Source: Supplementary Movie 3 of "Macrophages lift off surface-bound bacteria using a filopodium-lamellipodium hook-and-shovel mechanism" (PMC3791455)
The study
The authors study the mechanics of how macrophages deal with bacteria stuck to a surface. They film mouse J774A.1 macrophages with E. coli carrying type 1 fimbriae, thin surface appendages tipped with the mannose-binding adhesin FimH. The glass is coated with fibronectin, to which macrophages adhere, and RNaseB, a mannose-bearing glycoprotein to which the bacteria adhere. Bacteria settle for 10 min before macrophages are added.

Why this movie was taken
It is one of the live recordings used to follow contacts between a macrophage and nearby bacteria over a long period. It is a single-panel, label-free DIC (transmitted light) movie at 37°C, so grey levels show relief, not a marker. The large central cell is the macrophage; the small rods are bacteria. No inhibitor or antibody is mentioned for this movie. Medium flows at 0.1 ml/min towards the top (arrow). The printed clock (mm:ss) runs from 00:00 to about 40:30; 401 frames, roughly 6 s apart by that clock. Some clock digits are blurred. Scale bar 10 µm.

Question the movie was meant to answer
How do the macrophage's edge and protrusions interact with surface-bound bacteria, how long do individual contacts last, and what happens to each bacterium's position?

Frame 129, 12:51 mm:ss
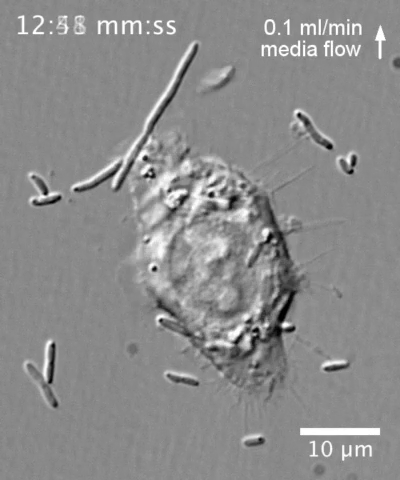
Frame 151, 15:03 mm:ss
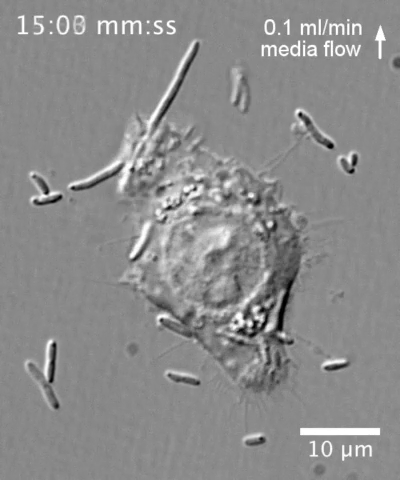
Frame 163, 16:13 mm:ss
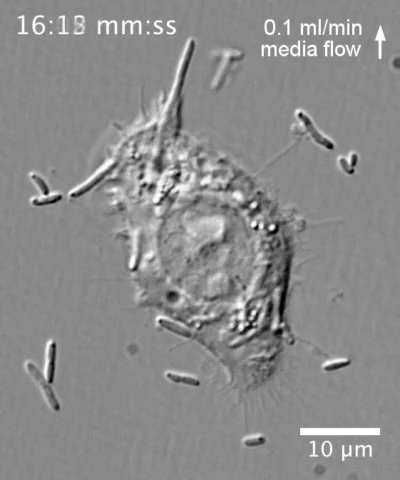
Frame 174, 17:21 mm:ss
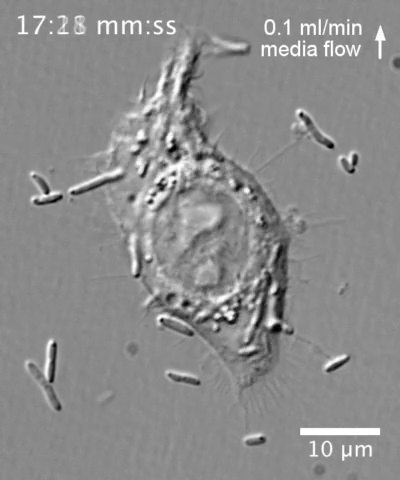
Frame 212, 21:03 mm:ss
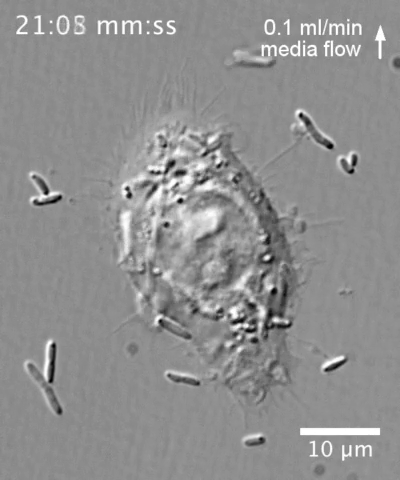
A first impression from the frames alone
A partly released bacterium swings right round a fixed pivot, including against the flow, so a flagellar motor may drive it. Seen: after about 12:30 this rod blurs and appears as V, T, X and arc shapes. Across the sheets its centre falls on every side of a point near its original downstream pole. It lies upstream of that point near 15:03 and 22:23, downstream near 18:15 and 24:00, and to the sides in between. It stays for about 14 min before leaving. A rod that flow alone aligned should point downstream and stay there. Known: E. coli tethered by one appendage or pole can be spun by their own flagellar motors. Inference: one pole stays bonded while motor torque, or Brownian motion in a weak near-wall flow, turns the body. This would be a bacterial force acting on the adhesive bonds that does not come from the macrophage, and it could also explain other pivoting rods. Frame blending hides the direction and speed, and the strain's motility is not given.

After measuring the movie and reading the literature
A loosely tethered bacterium swings about before leaving
One bacterium beside a macrophage came mostly loose from the glass and turned through every direction for about 14 minutes before leaving, most likely a body on a slack tether in locally slow fluid, although the cause was not tested and a bacterial motor cannot be ruled out.

Whether a motor or heat turned this rod was not tested: there is no motor mutant, no-flow control or fast video. Also against a thermal reading, Fig. 5b gives a shear stress of 0.06 pN/um2, at which flow should pin a tethered rod downstream.

What is seen is one rod. E. coli with type 1 fimbriae are held on mannose-coated glass by many FimH bonds. For 126 frames this rod stays in place and rocks about its middle. Within two frames it breaks free, then points upstream, downstream and sideways, sometimes end-on, and is gone by frame 272. Blending makes the V and X shapes, but neighbouring rods stay single, so the motion is real.

Two parts of the first description fail. The pivot is not fixed: a third of fits pass within 5 px of the best single point, against 98% before release, and the centre wanders about 3 um. The rod is not always clear of the cell: no filopodium is visible at release, but one reaches to or near it later. A wandering centre suits a slack, re-binding tether better than a hinge (inference).

Why does it turn upstream? Actual flow may be far below nominal here: one drifting bacterium moved at about 0.6 um/s. At 0.5 um/s I calculate about 5 kT of alignment, which heat can overcome. But that is one particle, at unknown height on another flank. The angular memory, 0.33, 0.23 and 0.12 over three frames, is nearer to simulated Brownian turning than to spinning at 0.1 Hz or faster. The support is modest: lag 1 is lower than simulated, lag 2 is significant in 3 of 5 windows and lag 3 in 1 of 5, and neighbouring frames carry over content. Thermal turning is my preferred reading at about 60%, a motor about 22%.

In Movie 3 one other of 7 measured regions holds a swinging rod. No other movie shows the full sequence; one of 7 rods in Movie 2 turns repeatedly.

The paper does not report this rod in its text, supplement or Figs 1, 2 and 5. Pilus-held E. coli moving several um, even against flow, and Brownian motion of bacteria on re-binding tethers are in print. What is left is a single clear example, of low interest. It shows that one bacterium left without visible lamellipodial pickup, not how often or why.

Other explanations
(1) Flagellar motor, about 22%. For: K-12 host could be flagellated (motility not stated); would help explain upstream poses if flow were at the nominal value. Against: steady spinning at 0.1 Hz or faster is disfavoured by memory at lags 2-3, but this is weakened by frame carry-over and by two windows without it; no fixed pivot. Intermittent or weak motor action is not excluded.
(2) Macrophage as main driver, about 12%. Against: no filopodium seen at release. For: contact or near-contact later, with a quieter rod in frames 256-262.
(3) Flow alone, about 4%. Against: 37 of 137 fitted poses upstream and 58 sideways. Unsteady or recirculating flow beside the cell was not measured.
(4) Artefact, about 2%. Blending makes the V, T and X shapes, but neighbouring rods stay single, so the motion is real.

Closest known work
PMC3683016 (opened, passages), nearest: E. coli held by type I pili in a flow chamber shift up to about 4.5 um and move against flow when pili contract after flow is lowered. Same appendage and similar displacement; differs in that flow was stepped, and no free turning is described in the passages read.
PMC5491521 (opened, passages): bacteria on glass show confined Brownian motion on re-binding tethers. Same idea; but amplitudes are tens of nm, the listed strains are cocci, and bacteria do not detach collectively, unlike this rod.
PMC4256016 (opened, passages): one activated FimH bond anchors E. coli, which creep as fimbriae uncoil at raised shear.
PMC8755817 (opened, passages): poorly motile E. coli JM109 near a surface shows Brownian motion; not tethered.
Tethered E. coli spun by motors is established knowledge; no such paper was opened. AAEC191A motility was searched and not found.
Left as new: only this single case of minutes-long turning through all directions, then departure, beside a macrophage.

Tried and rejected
Largest-blob tracking without cell exclusion: contaminated in frames 166-195. Unmasked occupancy map: maxima on the label, redone. Automatic floater search: swamped by rocking rods, replaced by a targeted box. Signed rotation (-1.2 deg per frame): not interpretable modulo 180 deg. Pooled lag-1 angular memory as evidence against a motor: dropped, because neighbouring frames share content and a simulated fast spinner with sharing gives 0.09-0.13. My earlier statement that flow is weak, made before Fig. 5b was opened, is now narrowed to one drifting bacterium.

